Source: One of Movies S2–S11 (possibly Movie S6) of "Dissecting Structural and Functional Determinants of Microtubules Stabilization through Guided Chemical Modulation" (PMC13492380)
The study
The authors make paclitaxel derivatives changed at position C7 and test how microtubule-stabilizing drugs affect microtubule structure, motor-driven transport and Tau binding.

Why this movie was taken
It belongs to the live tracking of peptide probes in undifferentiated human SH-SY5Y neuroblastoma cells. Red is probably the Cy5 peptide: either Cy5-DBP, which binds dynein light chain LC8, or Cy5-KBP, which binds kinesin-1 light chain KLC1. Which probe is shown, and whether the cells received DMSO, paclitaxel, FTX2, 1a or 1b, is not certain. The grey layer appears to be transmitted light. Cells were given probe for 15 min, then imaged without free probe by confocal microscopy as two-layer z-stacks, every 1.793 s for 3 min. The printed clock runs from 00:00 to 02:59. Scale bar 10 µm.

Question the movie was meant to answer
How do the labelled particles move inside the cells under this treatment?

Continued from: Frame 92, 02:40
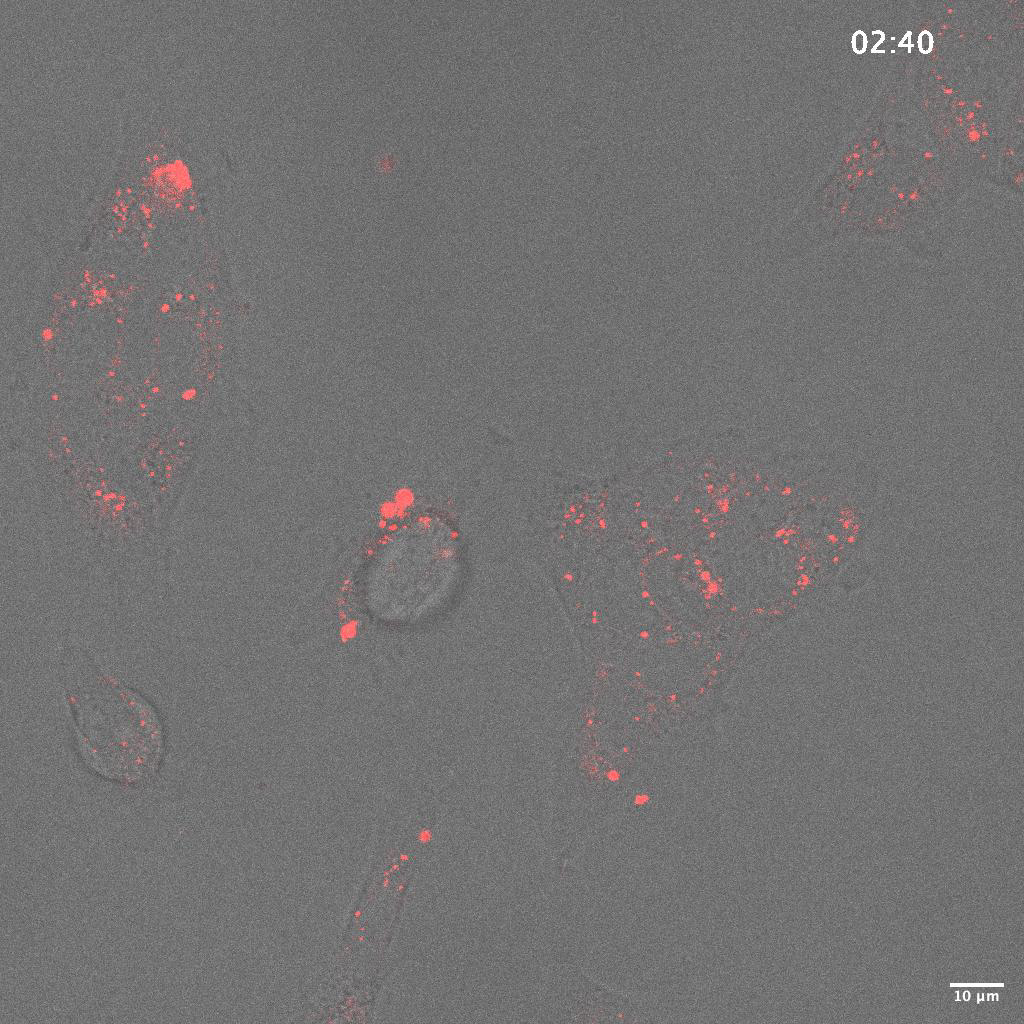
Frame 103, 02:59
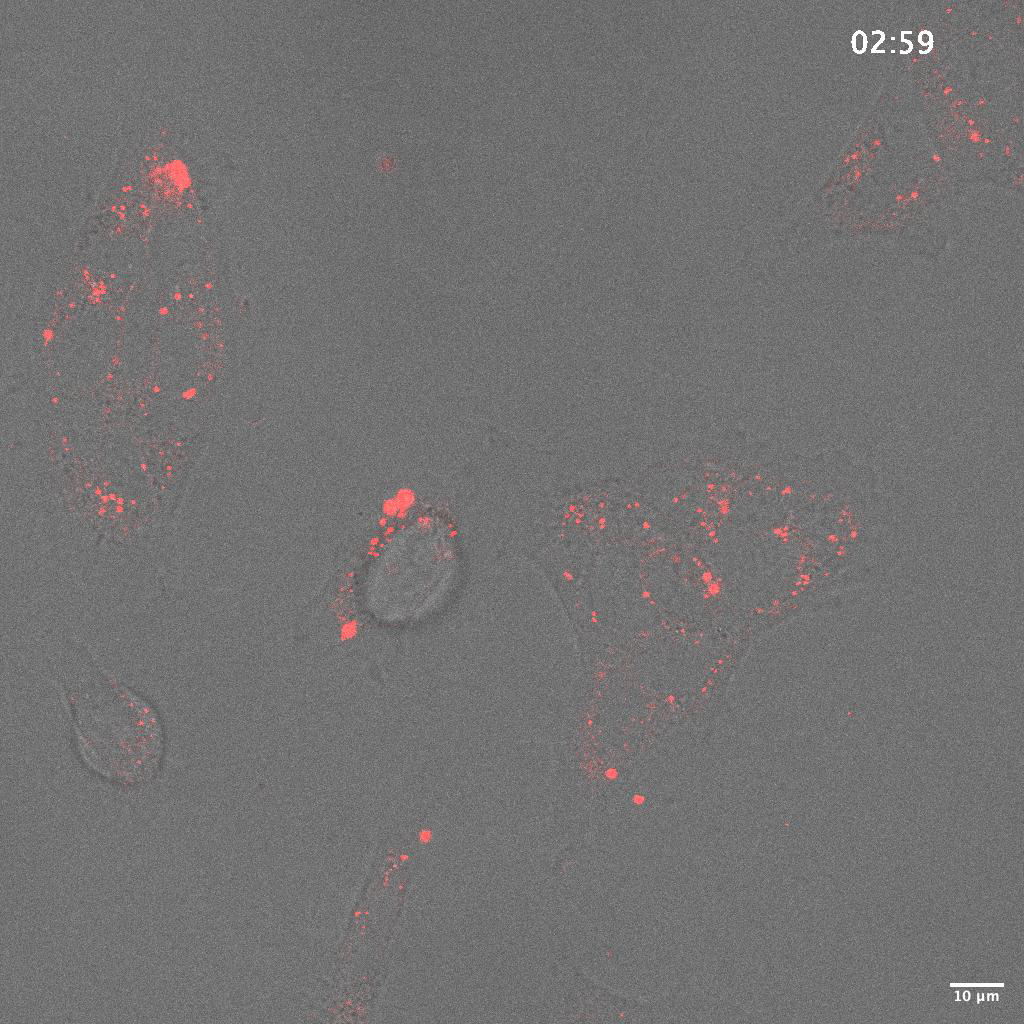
The cells end the three minutes with most probe-bearing compartments still confined. The particle that ran inward in two steps takes no third: it stays within about 0.8 µm of its 02:40 position, just short of the cluster beside the nucleus, and a second faint punctum appears next to it. Tethering or a motor stall could hold it there.

In the large, spread group, the particle that had stepped toward its cell's pointed end moves again, about 1.9 µm in under four seconds around 02:48, then stops. Step and pause thus repeat in more than one cell. In the elongated group, one medium particle near the nucleus shifts about 0.7 µm while the adjacent pair barely moves. Its average of roughly 0.04 µm/s is far below typical motor speed, fitting drift within crowded cytoplasm or a brief motor tug.

Beads along the rounded cell's edge brighten while other puncta stay about as sharp, so the beads or that cell's surface probably shifted into the imaged depth. Overall, the movie shows local rearrangement with a few short stop-and-go runs; without a matched comparison, this cannot be called drug-impaired transport.

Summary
Neuroblastoma cells usually move vesicles along microtubules by dynein and kinesin, with tethering and opposing motors producing pauses. Here the peptide-bearing compartments, probably vesicles or endosomes, mostly jostled around their positions from 00:00 to 02:59, broken by a few short runs. In the elongated group, one particle stepped about 1.5 µm inward to the tip cluster by 00:22. Another hopped 1.9 µm outward by 01:22, waited, then ran back inward about 4 µm at 02:06–02:17 and 3 µm more by 02:40. It can be followed throughout, so one cargo moved both ways with long pauses. The large, spread group showed similar runs of roughly 2–5 µm.

The elongated group's tip cluster moved steadily tipward throughout, about 4 µm in all, and its bright core at least doubled in area. Bodies on both sides of the group also shifted about 2.3 µm tipward, while the cells' transmitted-light texture moved only about 0.6 µm and the spot outside stayed put. Thus "parked" includes slow drift. The margin body's brightening and fading looks local, probably its own movement in depth.

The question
Partly. Most labelled particles show confined, local movement: half shift no more than about 0.4 µm in 30 seconds, and large particles beside nuclei move only about 1 µm over the movie. A minority make directed runs at about 0.2–0.5 µm/s, separated by pauses, in either direction. The movie does not show whether dynein, kinesin or a drug causes this: microtubules are unlabelled and their polarity is unknown. The order of the paper's movie files points to Cy5-DBP in 1b-treated cells. The field that this order makes the DMSO control shows a similar typical shift, about 0.46 µm in 30 seconds. Long bursts were fewer here, but one field each, at different magnification, cannot establish a difference. The authors report that among these treatments only paclitaxel significantly changed Cy5-DBP transport, shortening displacement by about 20% without changing speed. Shallow imaging also hides exits.

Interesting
1. The tip cluster, beside a nucleus, becomes larger and brighter as it moves outward (00:00, 01:31, 02:59), although total signal in its cell group falls. Vesicles may be gathering at a microtubule-organizing or recycling site, or fusing; one particle visibly reached its edge early on. Confidence is high for the shift and moderate for accumulation, because depth may have changed. Full-depth imaging with centrosome, Rab11 and LAMP1 markers would test this.

2. Bodies on both sides of the elongated group creep tipward together, at roughly 0.7–0.8 µm/min, more than the cells themselves appear to move. This suggests slow flow or shape change at the margins that adds to apparent particle motion. Confidence is moderate. A membrane marker and cell-frame tracking, with and without actomyosin inhibition, could separate it from transport.

3. The rounded cell keeps large bright bodies at its edge, and a chain of beads is prominent there by 02:59. These could be probe-coated blebs, debris or surface aggregates. Confidence that they differ from ordinary cytoplasmic puncta is moderate; their nature is unknown. A membrane dye, annexin V and quenching of surface Cy5 would distinguish them.

